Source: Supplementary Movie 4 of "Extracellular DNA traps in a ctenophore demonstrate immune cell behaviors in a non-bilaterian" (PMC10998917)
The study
The authors mechanically dissociate whole adults of the ctenophore (comb jelly) Mnemiopsis leidyi, keep the isolated cells in filtered seawater in vitro, expose them to microbial particles or drugs, and image how the cells behave.

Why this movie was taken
It is part of the basic description of how isolated cells behave when bacteria are present. It is a single-panel time-lapse of live cells, with fluorescence merged on a transmitted-light image (the caption says brightfield, the text says DIC; grey). Green is fluorescently labelled E. coli; the text describes the bacteria as killed. Red is Lysotracker Red, which labels lysosomes in the Mnemiopsis cells. The caption calls the filmed cell stellate, while the text speaks of amoeboid cells. No genetic manipulation is described. The printed clock runs from 0 to 19:51.276, apparently minutes and seconds, over 90 frames (about 13 s apart if evenly spaced). Scale bar 10 µm.

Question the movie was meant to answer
How do the shape and position of an isolated Mnemiopsis cell change over time among bacteria, and what, if anything, happens between the cell and the bacteria near it?

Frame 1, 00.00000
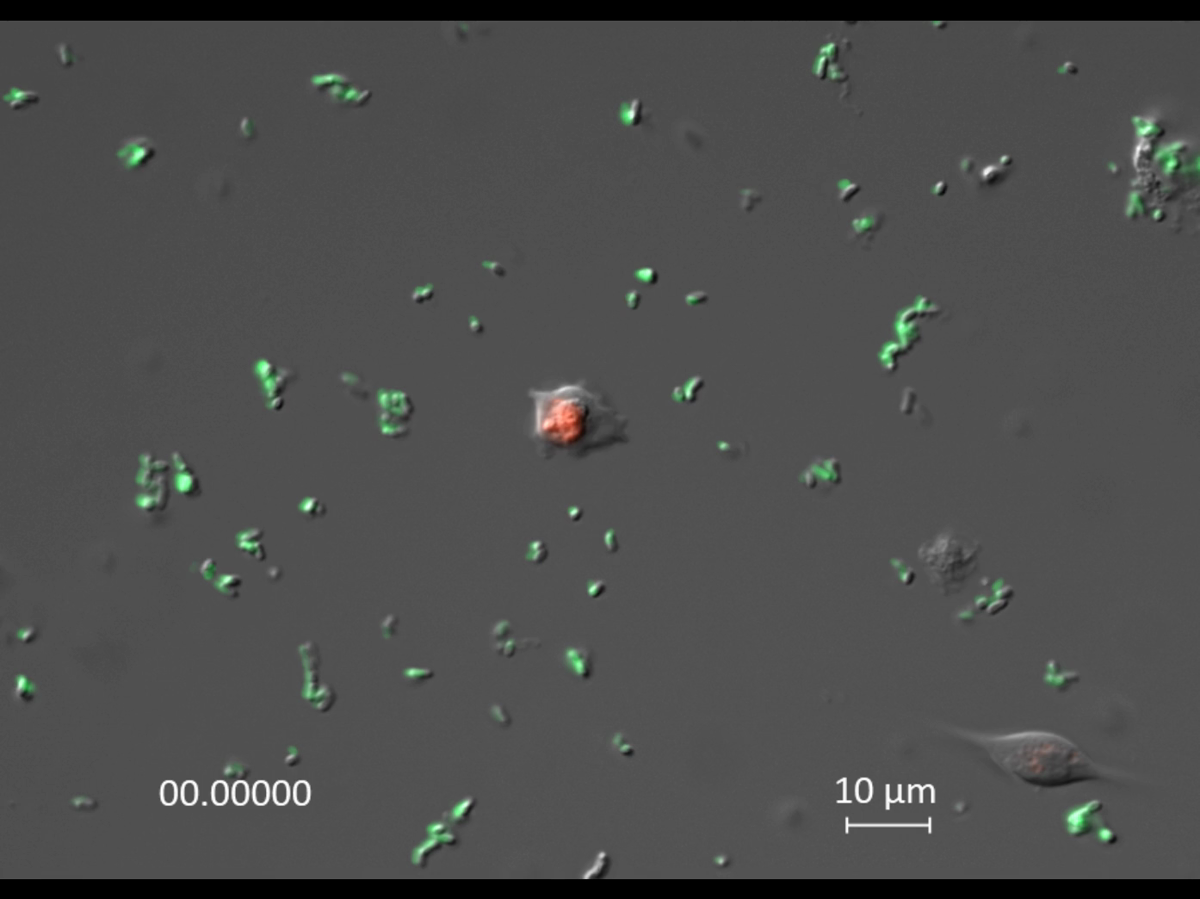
The system is a single cell freed from the body of *Mnemiopsis*, now working alone among killed, fluorescent *E. coli*. In other animals, wandering phagocytes crawl by pushing out thin actin-driven sheets or spikes while myosin pulls in the rear. When their membrane touches a microbe, receptors trigger its wrapping into a phagosome, which then fuses with acidic lysosomes that digest it. Whether this ctenophore cell does the same is what the movie tests. Dead bacteria cannot swim, so contact should depend on the cell's own movement, apart from drift or flow.

The central cell is attached and spread, probably ready to crawl: a thin, angular skirt of cytoplasm with pointed corners, about 11 µm across, surrounds a compact body. Lysotracker fills a lumpy cluster roughly 5 µm wide, so the cell already holds many acidic compartments, though what they contain is unknown. No bacterial signal is evident inside it, and the nearest bacteria, single or clumped, lie several micrometres beyond its edge, so feeding here has not visibly begun. A neighbouring spindle-shaped cell with two tapering processes has only faint, scattered Lysotracker, suggesting a different cell type or state. One still frame cannot show which way, or whether, either cell is moving.

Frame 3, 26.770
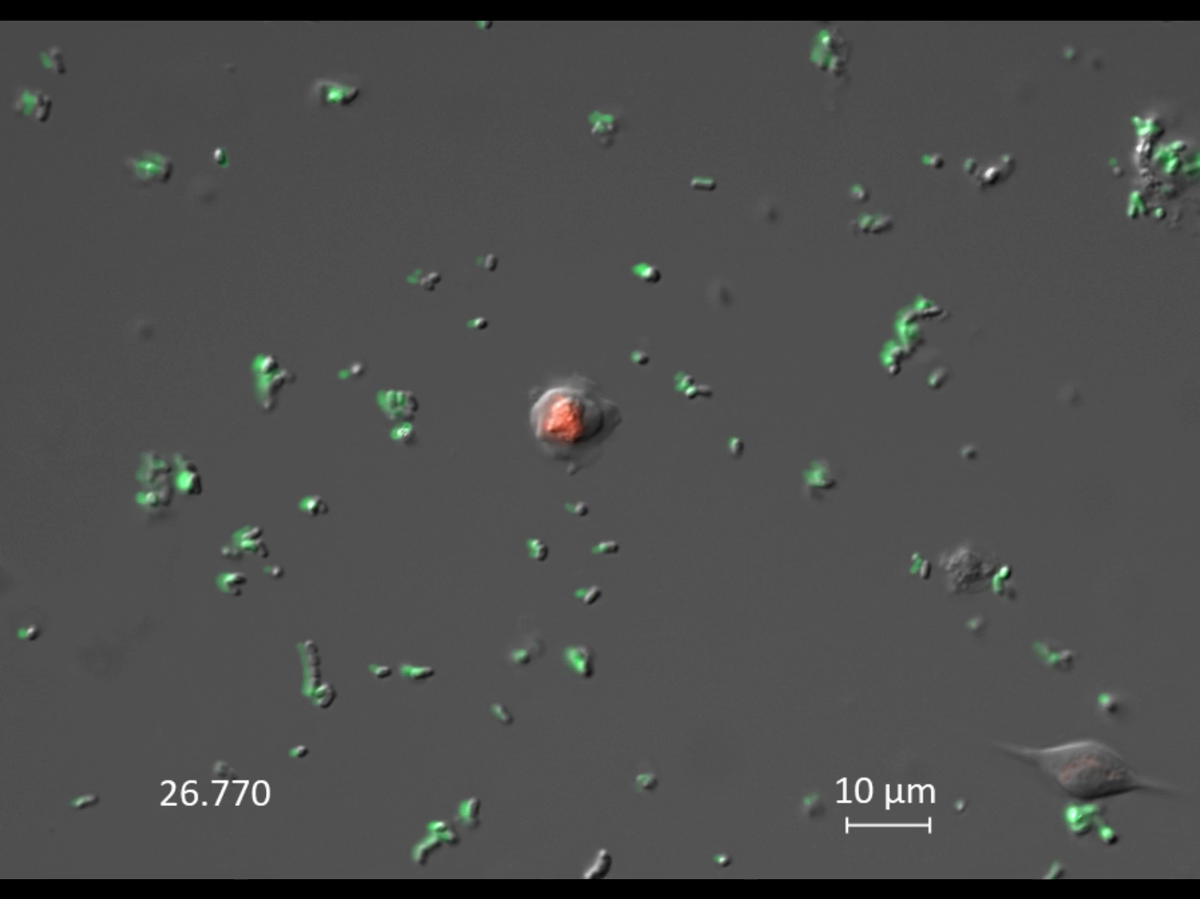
The central cell is reshaping its edge without yet travelling. Its pointed corners have drawn in and the thin skirt is now a rounder, scalloped rim, with most of the change in the first 13 s, while the Lysotracker cluster stays in place. Retracting and re-extending lamellae within seconds fits actin turnover at the margin with some myosin pull, though neither is labelled. Nothing here shows a chosen direction. The nearest bacteria still lie outside the rim, and no bacterial signal appears among the lysosomes, so there is no visible capture.

The loose bacteria turn and shift by small, uncoordinated amounts while larger clumps stay put, which fits Brownian motion of dead cells, some stuck to the glass. Chance collisions could therefore also bring prey to the cell. The spindle-shaped neighbour moved about 5–6 µm, nearly all in the first 13 s, then stopped. Its two processes moved along with it almost unchanged, so it probably slid or was nudged while loosely attached, though a brief active pull is possible.

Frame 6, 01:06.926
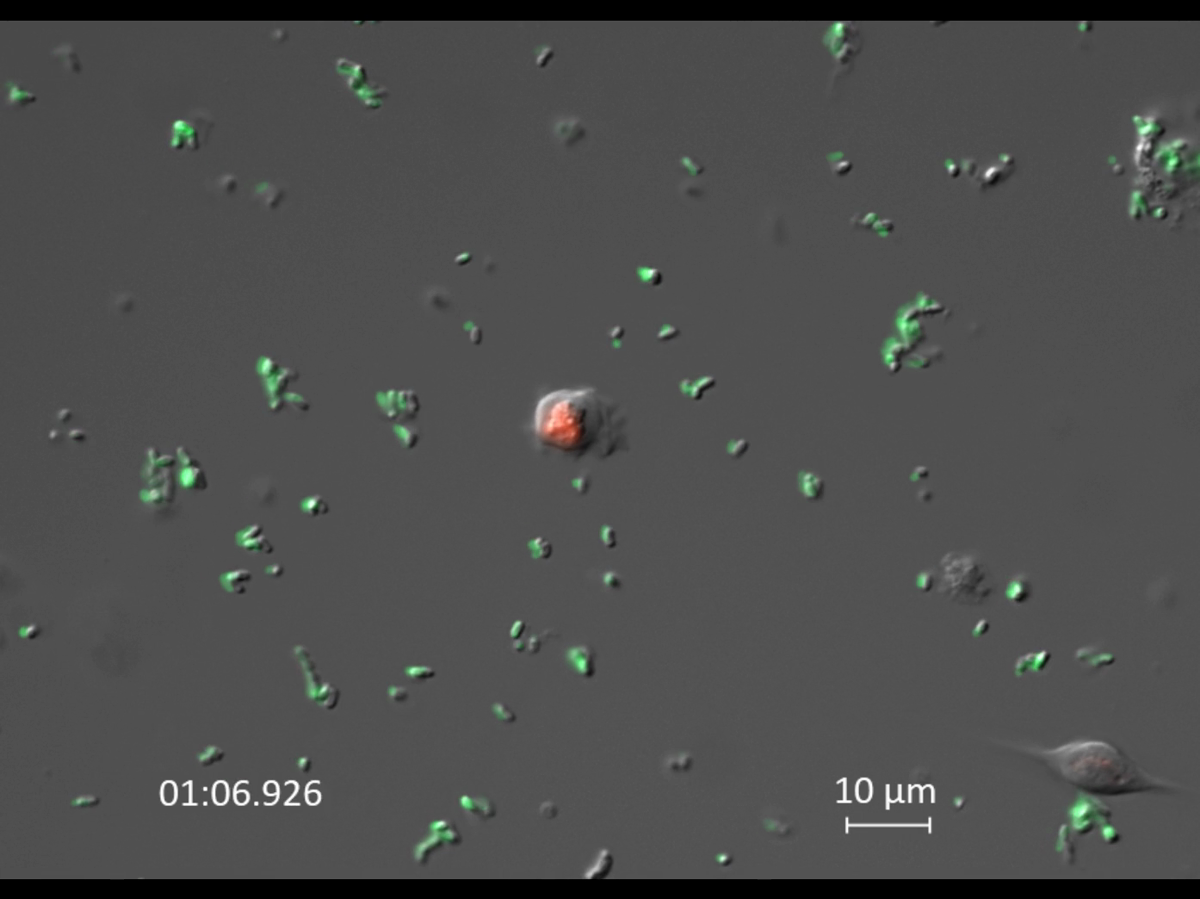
The central cell is becoming lopsided, which may be a first step toward polarity, but it is not yet travelling. Its thin rim, which ran around most of the body, now lies mainly on the side away from the Lysotracker cluster as a ragged, ruffled lamella. The opposite edge is smoother and tight around the body, apart from short, fine spikes. The shift built up over about 40 s, as the lamella kept changing outline while body and lysosomes barely moved. This would fit actin assembly concentrating on one side with contraction holding the other, though neither is labelled, and a lamella that ruffles without advancing probably grips the glass poorly.

The bacterium nearest the cell came about 2–3 µm closer in small steps, but still sits a few micrometres from the rim. Drift or Brownian motion could explain this, and no connecting process is visible. No bacterial signal appears inside the cell. The spindle-shaped neighbour has stayed nearly still, which weakens the idea of sustained crawling.

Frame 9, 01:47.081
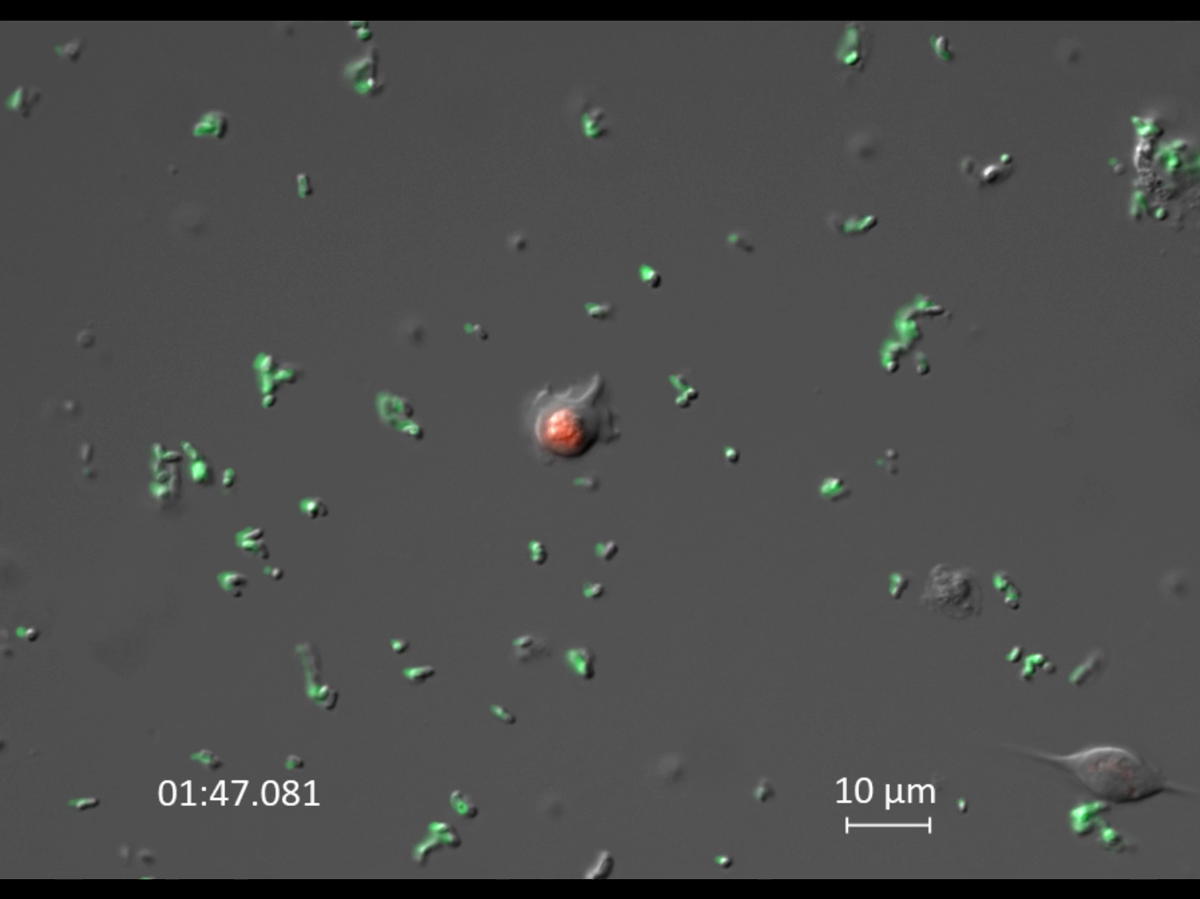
The central cell has abandoned its broad ragged lamella and is putting its protrusion into a narrower one. Within about 13 s the lamella drew in to a smoother edge. Over the same interval a point appeared at an adjacent part of the margin, then grew into a tapering horn about 3 µm long that kept its place, with a lower ridge beside it. Persistent growth at one spot suggests sustained local actin assembly, unlike the earlier flickering rim, though actin is not labelled. The body has not advanced, and the lysosome cluster has only become rounder, perhaps as the cortex around it tightened. The lopsidedness I called a possible first step toward polarity therefore did not hold; the cell looks exploratory.

The horn touches no visible bacterium. The bacterium nearest the cell drifted in and out of focus beside the rim, so it is probably diffusing freely rather than tethered. No bacterial signal appears inside. The spindle-shaped neighbour shifted about 2–3 µm, too little to separate creeping from drift.

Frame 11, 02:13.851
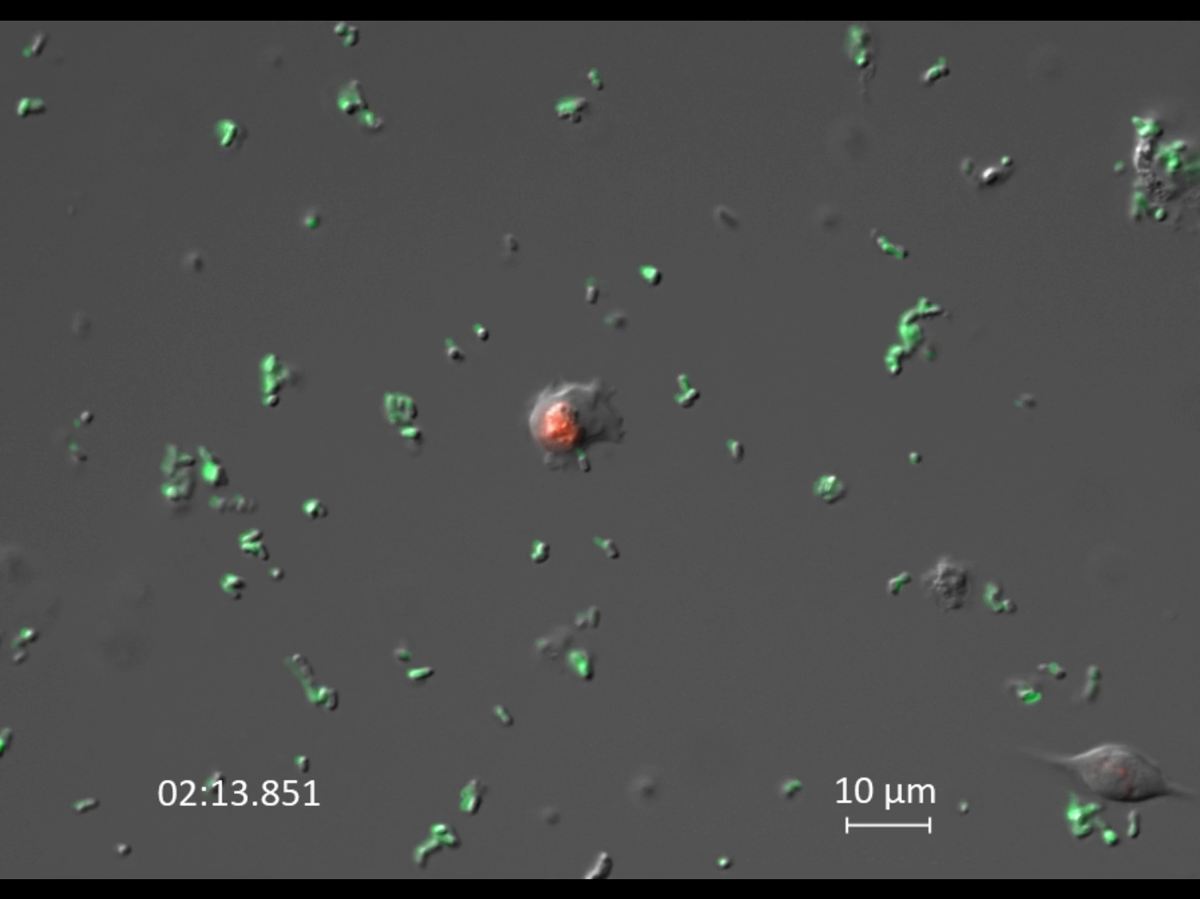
The central cell is spreading again, and for the first time a bacterium appears to touch it. The horn lost its separate shape within about 27 s as a ragged lamella refilled the margin around and beside it, returning the cell to roughly 11 µm across. The horn was therefore another short-lived protrusion, perhaps a fold of this sheet, rather than the start of a leading edge. The body has stayed put; its lysosome cluster is now less round, which may reflect relaxed cortical tension or simply shuffling organelles.

On the opposite margin, the nearby bacterium closed about 2 µm in two steps and now lies end-on against the rim, beside small new lobes of cytoplasm. Because the cell body did not advance, diffusion probably delivered it, though a thin, unseen process could have pulled it. This may be the first step of capture, but overlap at different heights could look the same. No cup surrounds it, and no bacterial signal has reached the lysosomes. The spindle-shaped neighbour barely moved.

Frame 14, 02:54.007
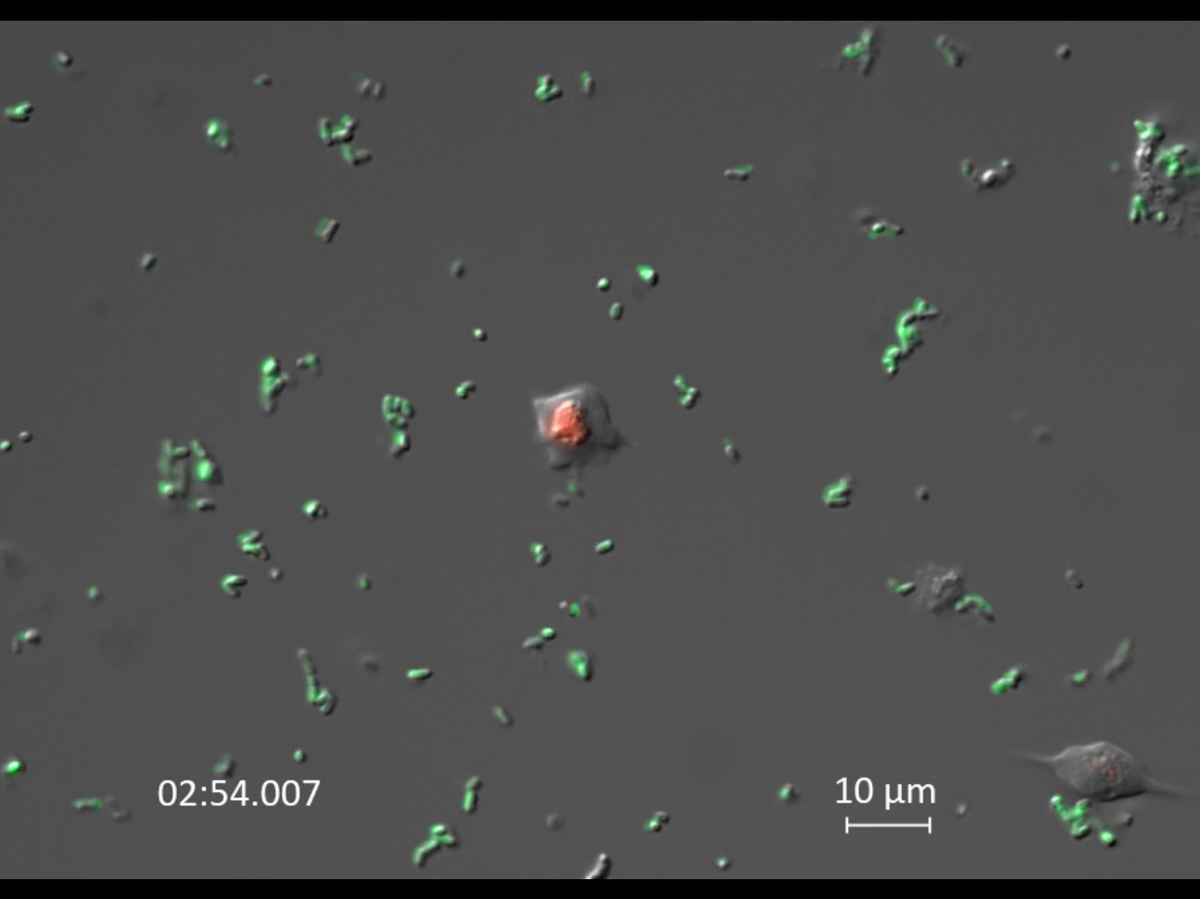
The central cell has become angular again and shows no sign of keeping the bacterium that reached its rim. That bacterium stayed at the margin for at least 13 s, then could no longer be picked out. A bacterium, probably the same one, now lies about 3 µm outside the rim. Its fluorescence and transmitted-light outlines are offset, which suggests that it moved between the two exposures and is not held firmly. This weakens my suggestion of a first step in capture, though a faint streak toward the cell leaves a fine tether possible. The Lysotracker cluster still contains no visible bacterial signal.

The ragged lamella has narrowed into a point with a thin tip. The previously tight margin beside the lysosomes first formed a small loop, then a sharp corner. With protrusion now on both sides, the cell looks stellate rather than polarized, probably as its sheet retracts between a few adhesion points. Its lysosomes shifted only about 1 µm, so it is still not clearly travelling.

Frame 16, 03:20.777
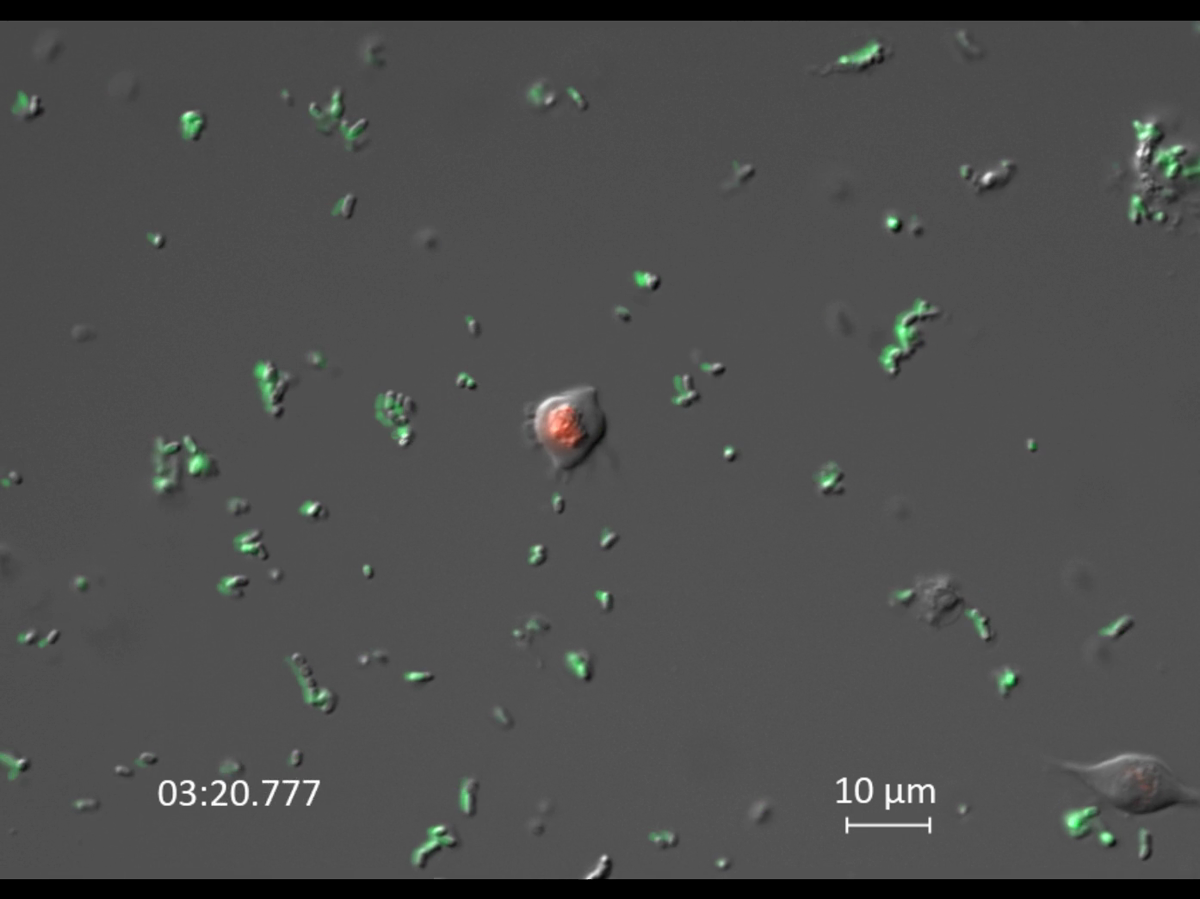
The central cell has reached toward the bacterium and then pulled back without taking it in. Within about 13 s, cytoplasm on that side tapered into a process about 3 µm long whose tip came up to the bacterium. Over the next 13 s the process withdrew and the whole margin tightened, turning the stellate cell into a smoother teardrop about 8–9 µm wide. Fine strands now fringe it on several sides, probably retraction fibres left at adhesion points, though filopodia could look the same. Cortical contraction by myosin would fit this rounding, but neither was labelled.

The bacterium stayed within 1–2 µm of its earlier position. I may therefore have leaned too far toward a free bacterium: a fine tether or sticking to the glass is plausible, although no continuous link is visible now. The compact Lysotracker cluster shows no bacterial signal.

The spindle-shaped neighbour advanced about 4 µm along its long axis in two steps, leaving its adjacent bacterial clump behind. This revives the possibility of active gliding, without excluding drift.

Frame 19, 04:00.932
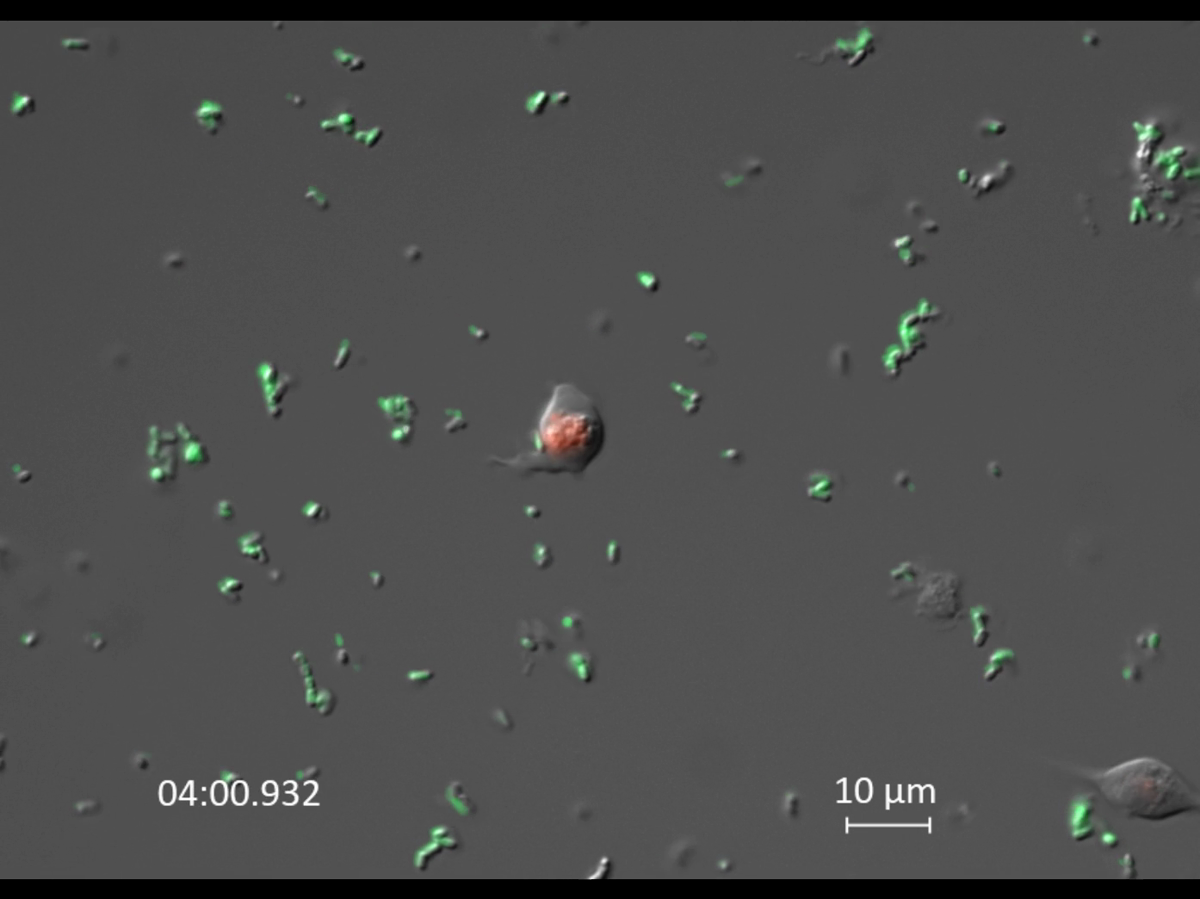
The central cell has put out its first long, persistent process and now has a bacterium against its side, so capture is possible but not yet shown. In about 27 s one corner grew into a tapering process roughly 8 µm long, some 0.3 µm/s, which fits fast actin assembly, though actin is not labelled. It then swung its tip about 4 µm around the body, so the tip is probably not anchored.

Bacterial signal first appeared at the margin near the lysosomes within 13 s, faintly, while the process was still only part-grown, and on a side of the body the process had not reached. The bacterium was therefore not delivered by the process. As the process swung toward that side, the signal moved about 3 µm along the margin into the crook between process and body, now abutting the Lysotracker cluster. The process may be helping to trap it, but chance contact or overlap at different heights remains possible. The cluster also loosened, its area growing by about a quarter, before any visible uptake.

The bacterium I suspected of being tethered was bypassed and is probably the one now drifting nearby, which weakens that idea. The spindle-shaped neighbour barely moved.

